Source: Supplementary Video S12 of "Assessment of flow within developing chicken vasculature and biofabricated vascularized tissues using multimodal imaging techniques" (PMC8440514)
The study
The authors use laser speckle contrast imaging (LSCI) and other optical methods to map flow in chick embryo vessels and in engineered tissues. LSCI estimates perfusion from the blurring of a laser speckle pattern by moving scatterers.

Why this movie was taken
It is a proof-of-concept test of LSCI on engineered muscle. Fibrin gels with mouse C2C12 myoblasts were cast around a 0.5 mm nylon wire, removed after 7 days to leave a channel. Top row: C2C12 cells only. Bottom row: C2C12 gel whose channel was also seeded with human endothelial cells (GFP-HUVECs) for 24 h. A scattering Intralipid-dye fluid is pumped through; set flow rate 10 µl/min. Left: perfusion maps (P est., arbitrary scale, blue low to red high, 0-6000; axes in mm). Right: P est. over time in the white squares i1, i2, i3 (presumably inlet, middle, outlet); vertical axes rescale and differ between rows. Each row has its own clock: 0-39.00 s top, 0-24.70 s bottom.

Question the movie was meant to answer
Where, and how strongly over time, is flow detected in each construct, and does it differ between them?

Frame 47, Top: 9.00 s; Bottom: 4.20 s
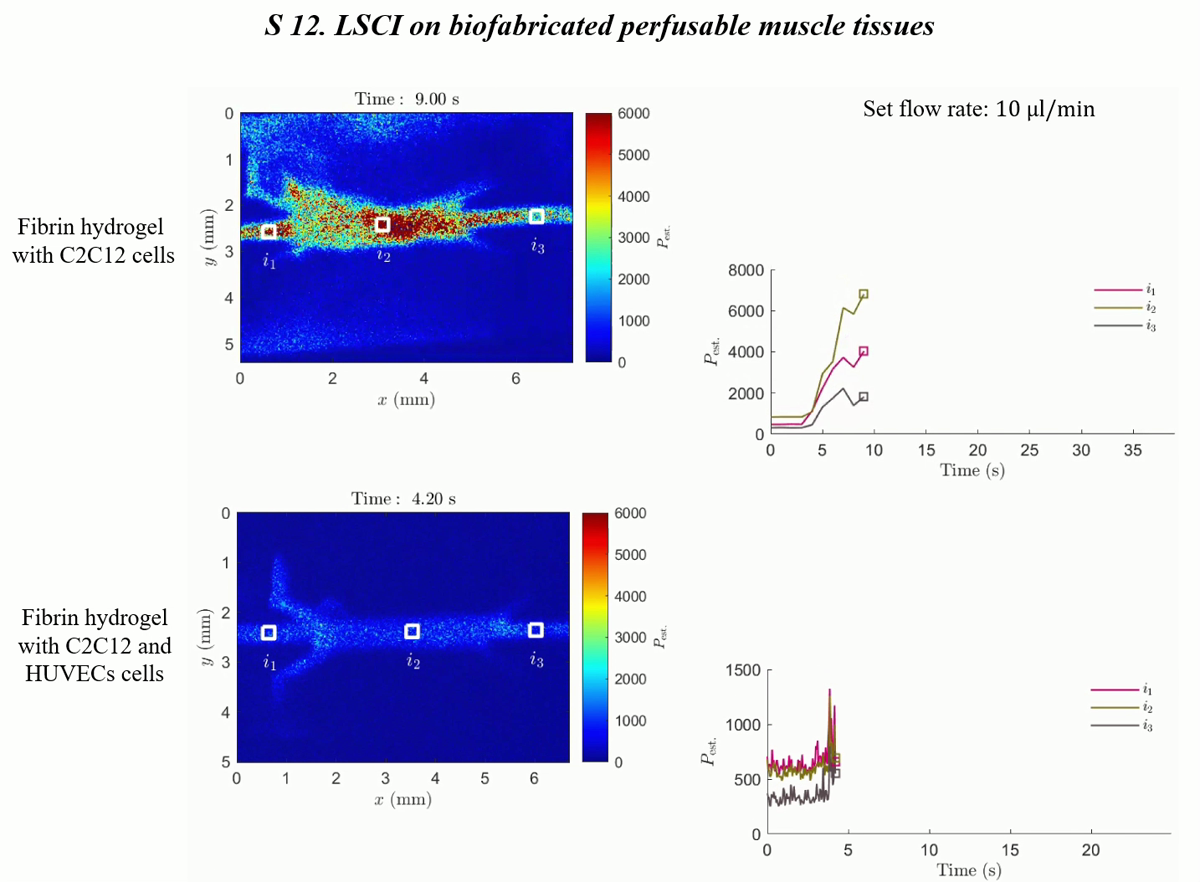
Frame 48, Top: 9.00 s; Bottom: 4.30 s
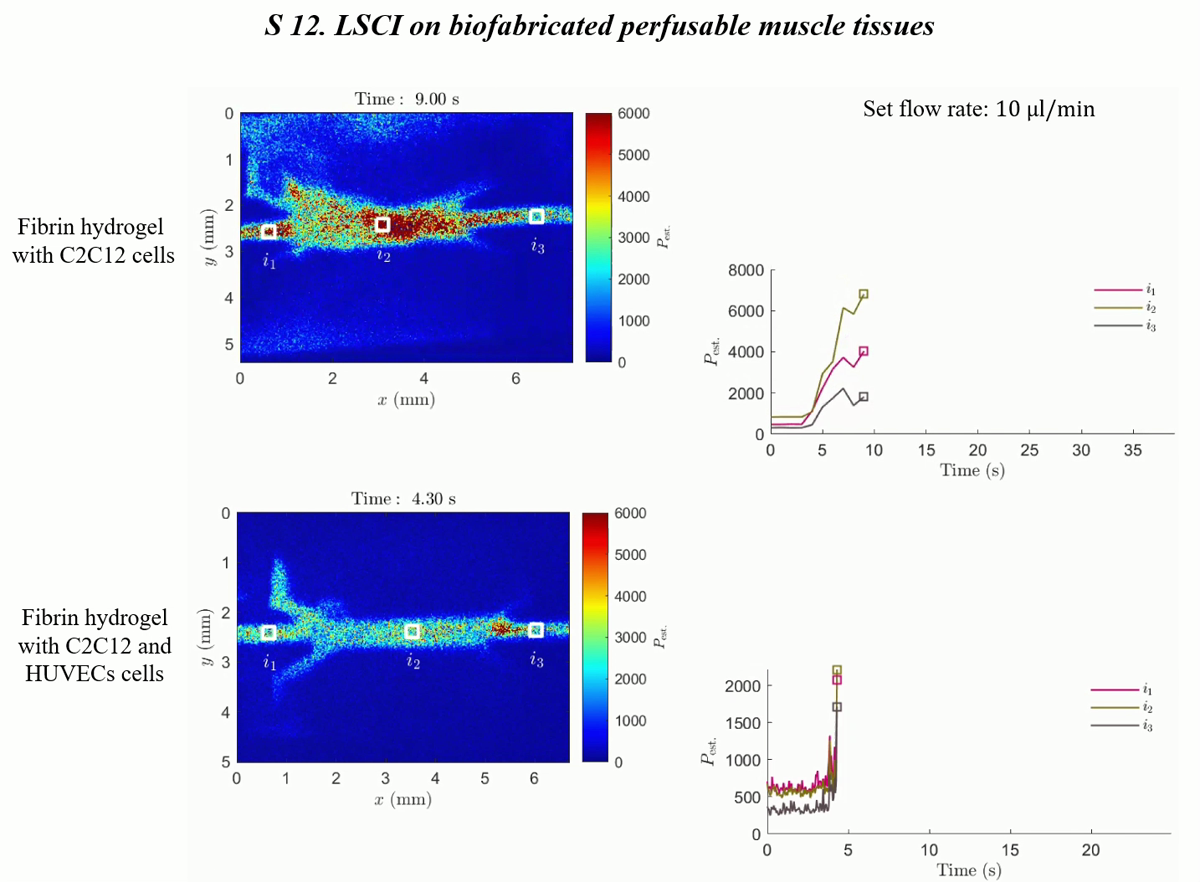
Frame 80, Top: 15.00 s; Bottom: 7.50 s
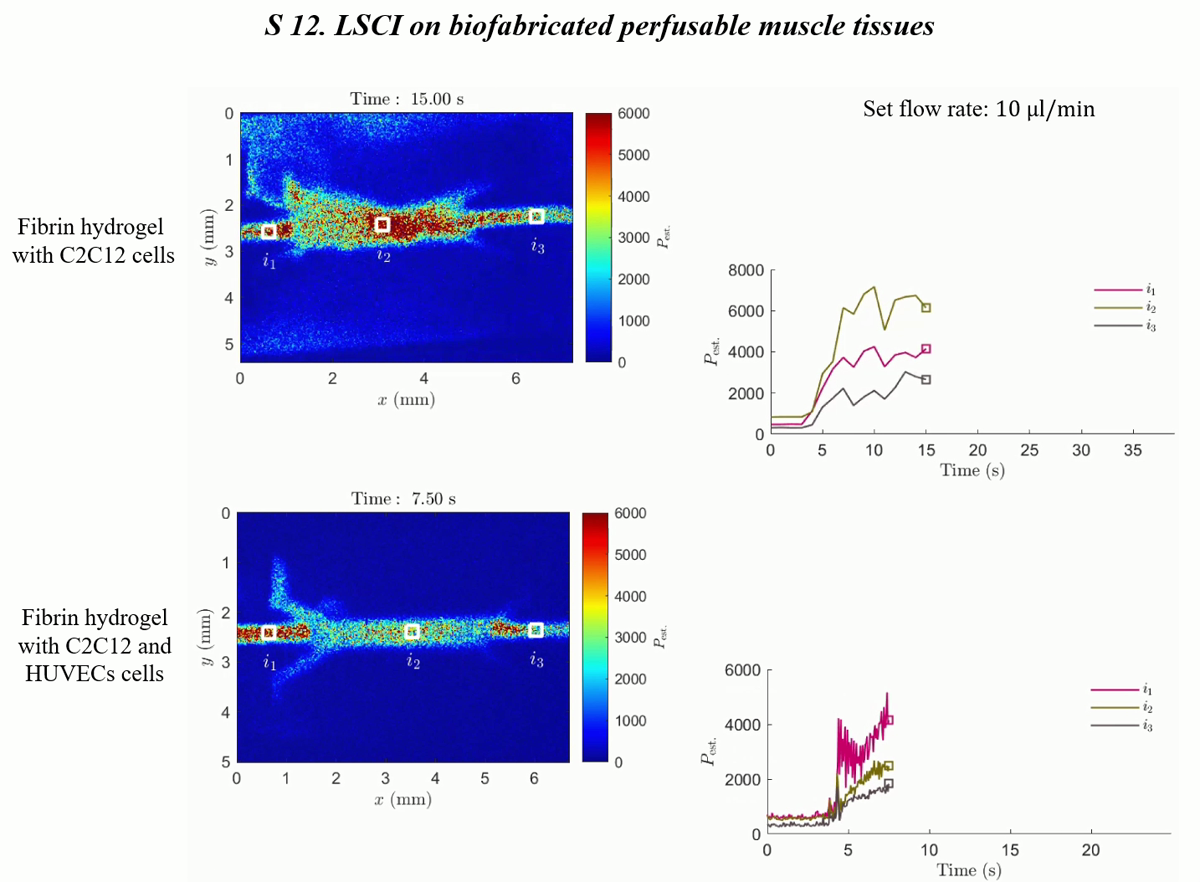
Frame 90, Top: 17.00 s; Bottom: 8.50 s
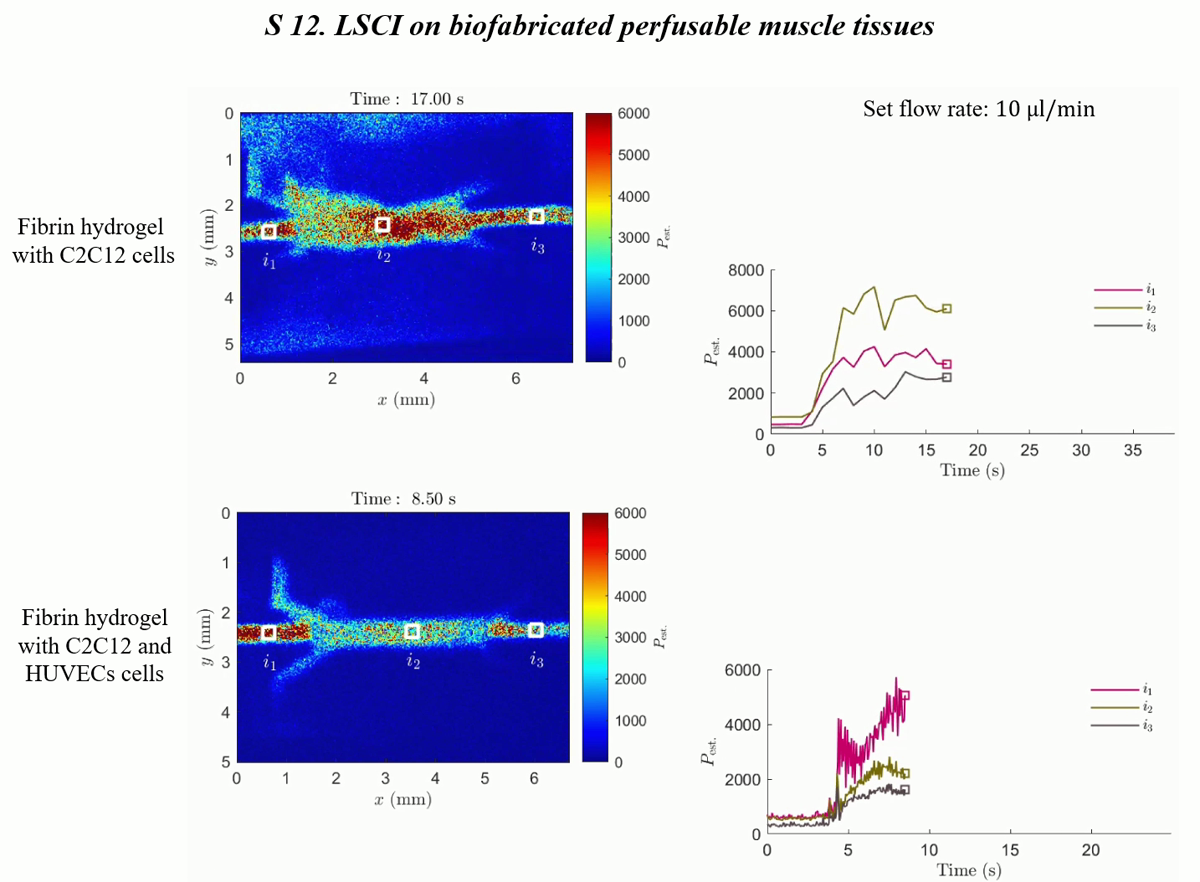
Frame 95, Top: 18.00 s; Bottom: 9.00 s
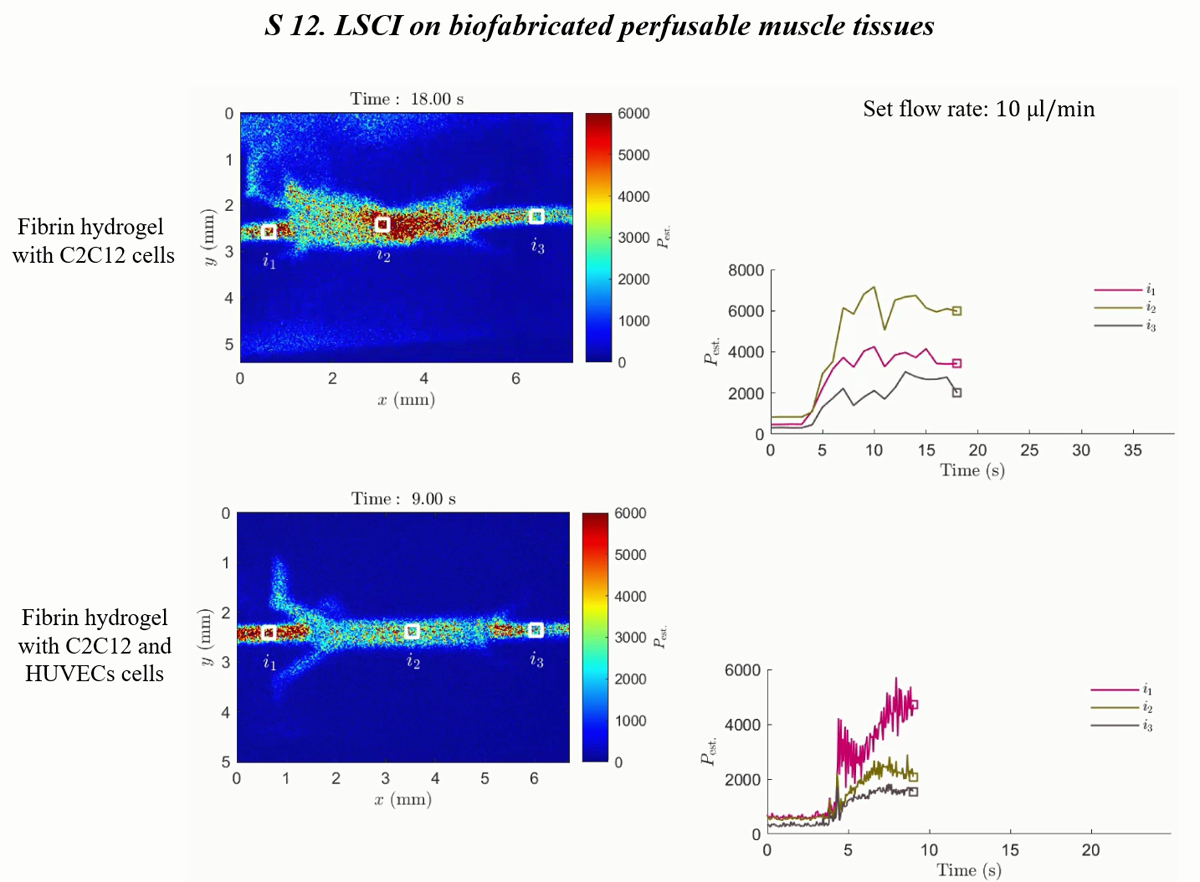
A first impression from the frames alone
The wider channel reads the faster motion, against simple continuity. Seen: at the same set flow rate, i2 plateaus near 6000 in the C2C12-only flare and near 2050 in the HUVEC-seeded lumen, although the flare is visibly wider. At rest the two differ little (about 820 and 655). Relative to rest the rise is about 7-fold against about 3-fold, so resting scattering alone does not account for it. Known: for equal volume flow, a wider round lumen has a lower mean speed. Inference: the flare may not be round. Myoblasts pulling on fibrin could have flattened it into a broad, shallow slit near the surface, giving fast flow over a large area. Unequal delivered flow, a different exposure or averaging (1 s against about 0.1 s sampling), or extra gel motion in the C2C12-only construct could also do it. If the slit is real, the map's width would mislead about lumen area and wall shear.

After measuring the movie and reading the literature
Wide channel's high reading does not mean speed
In one recording per gel, the wider muscle-only channel does give the higher mid-channel reading, but the method's own tube calibration does not read lower in wider tubes at equal pump rate and the paper's bar charts show the opposite ranking, so the movie gives no good reason to infer a flattened slit.

Does a wide channel in a muscle-cell gel carry unexpectedly fast fluid? Some tests cannot be run: nobody imaged channel depth, tracked beads or collected outflow, and there is one gel per condition. What can be judged is whether the movie gives a reason to believe it. It does not.

The readings are real. In the one recording of each gel, the middle square averages 6274 without endothelial cells and 2133 with them, from about 789 and 580 at rest.

The expectation they are set against is wrong for this method. Laser speckle responds to how often light is Doppler-shifted as well as to speed, and a wider lumen shifts light more often. In the authors' six tubes of 75-500 µm, the estimate at a given volume flow did not depend on diameter. The need for caliber correction is established elsewhere (PMC4640282; PMC4850477). The flare exceeds the calibrated range, so carrying this over is an inference.

The ranking also fails to repeat. Fig. 7E,H, the one other comparison, gives about 1260 for the C2C12 gel and 2850 for the HUVEC gel. Fig. 7C, captioned as a still of this video, shows a different channel shape and a four-fold lower scale, and resting values differ four-fold too. More than one recording or setting is probably involved; that is inference.

Within the gels the evidence is mixed. The square lies beside the flare's brighter neck, while the widest part reads about 3000, near the HUVEC lumen's 2700-2800. Over both gel-enclosed stretches, readings fall as width rises (-0.93 and -0.71). But the narrow end segments read lower than the wider middle in three of four pairs, and in the right part of the C2C12 gel the width relation vanishes once position is allowed for. The ends may be different tubing with different optics; this is untested. No simple rule links width to reading.

A two-fold difference at similar width remains. Three squares give three between-gel ratios (0.78, 2.9, 1.5), so no single exposure or scale error explains it. Fixed scattering ratio, noise inflation, delivered flow and leakage may each contribute. Signal in the gel beside the channel rises 2.0-2.6-fold without HUVECs and 1.3-1.4-fold with them, but by far less than the channel itself.

A flattened slit is not excluded; I give it about 6%. The useful residue is a caution: this movie alone cannot rank the two constructs or support a statement about wall shear.

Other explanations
A. Flattened shallow slit: about 8%. For: flare wider than the 0.5 mm wire; i2 exceeds narrower ends in 3 of 4 pairs; C2C12 can contract gels (PMC4109839, search abstract only). Against: widest flare does not read fastest; resting signal rises with width over the whole C2C12 gel (+0.85 to +0.93), suggesting more dynamic scattering there, not a thinner layer (inference; it is weak, +0.08 to +0.65, in the right part that holds the neck); reversed ranking in Fig. 7E,H. Depth was never imaged.
B. Wrong scattering ratio: plausible partial cause (about 40%). A true P of 2050 with rho 0.92 decoded at 0.85 gives 3185, not 6000; too small alone over the range tested.
C. One exposure or scale factor: under 10% alone, because the between-gel ratio is 0.78, 2.9 and 1.5 at the three squares and 1.35 at rest.
D. Unequal delivered flow or side leaks: plausible partial cause (about 40%). HUVEC i1 4820 drops to i2 2133 near side branches. Syringe pumps vary (PMC10007838). Not tested.
E. Noise bias when averaging P: partial. 10% contrast noise turns P=6000 into a mean near 10,700 but 2050 into 2206 (simulation). Cannot explain the four-fold gap at rest between movie (789) and Fig. 7E (about 200).
F. Extra gel motion or light spread from the channel: small part. Background beside the C2C12 channel DOES rise, 149 to 381 below, 235 to 571 above, 117 to 231 far away (2.0-2.6x); in the HUVEC gel 107 to 149, 110 to 156, 97 to 125 (1.3-1.4x). The rises (about 110-340, and 656 in the upper-left corner) are small beside the i2 rise of about 5500, so if additive (assumed) they cannot carry it. Leakage into the gel would also fit.

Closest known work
Nearest: PMC8440514 (source, opened): same movie, and 6 tube diameters show P est. follows flow rate rather than speed; it does not apply this to the flare or compare gels. PMC4640282 (opened, passages): uncorrected inverse correlation time mixes speed with vessel caliber and needs diameter correction; same principle, cortical vessels. PMC4850477 (opened, passages): the speed factor depends on number of scattering events, hence diameter, and a wrong rho makes correlation time 'deviate majorly'; phantoms and 10-55 µm vessels. PMC10007838 (opened, passages): syringe pumps have 8-20x the flow uncertainty of pressure-driven systems in LSCI phantoms. PMC4109839 (not opened, search abstract): C2C12 contract collagen-fibrin gels. What is left as new: no biology; only the mismatch between this movie/Fig. 7D and Fig. 7C,E, which is a caution about this paper.

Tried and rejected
My first draft's claim that within each gel wider simply reads slower: narrowed after a check, because it weakens with the narrow ends included, and in the right part of the C2C12 gel vanishes with position controlled or flips sign at one threshold. My first statement that the gel beside the channel stays dark: corrected, background rises 2.0-2.6x in the C2C12 gel. Single scale factor, rho alone, and averaging noise alone: each too small or the wrong pattern. Map pixels inside the i2 square (3654) are biased by clipping and the white border; traces used. Post-flow trace digitisation was contaminated by legend pixels and not used.

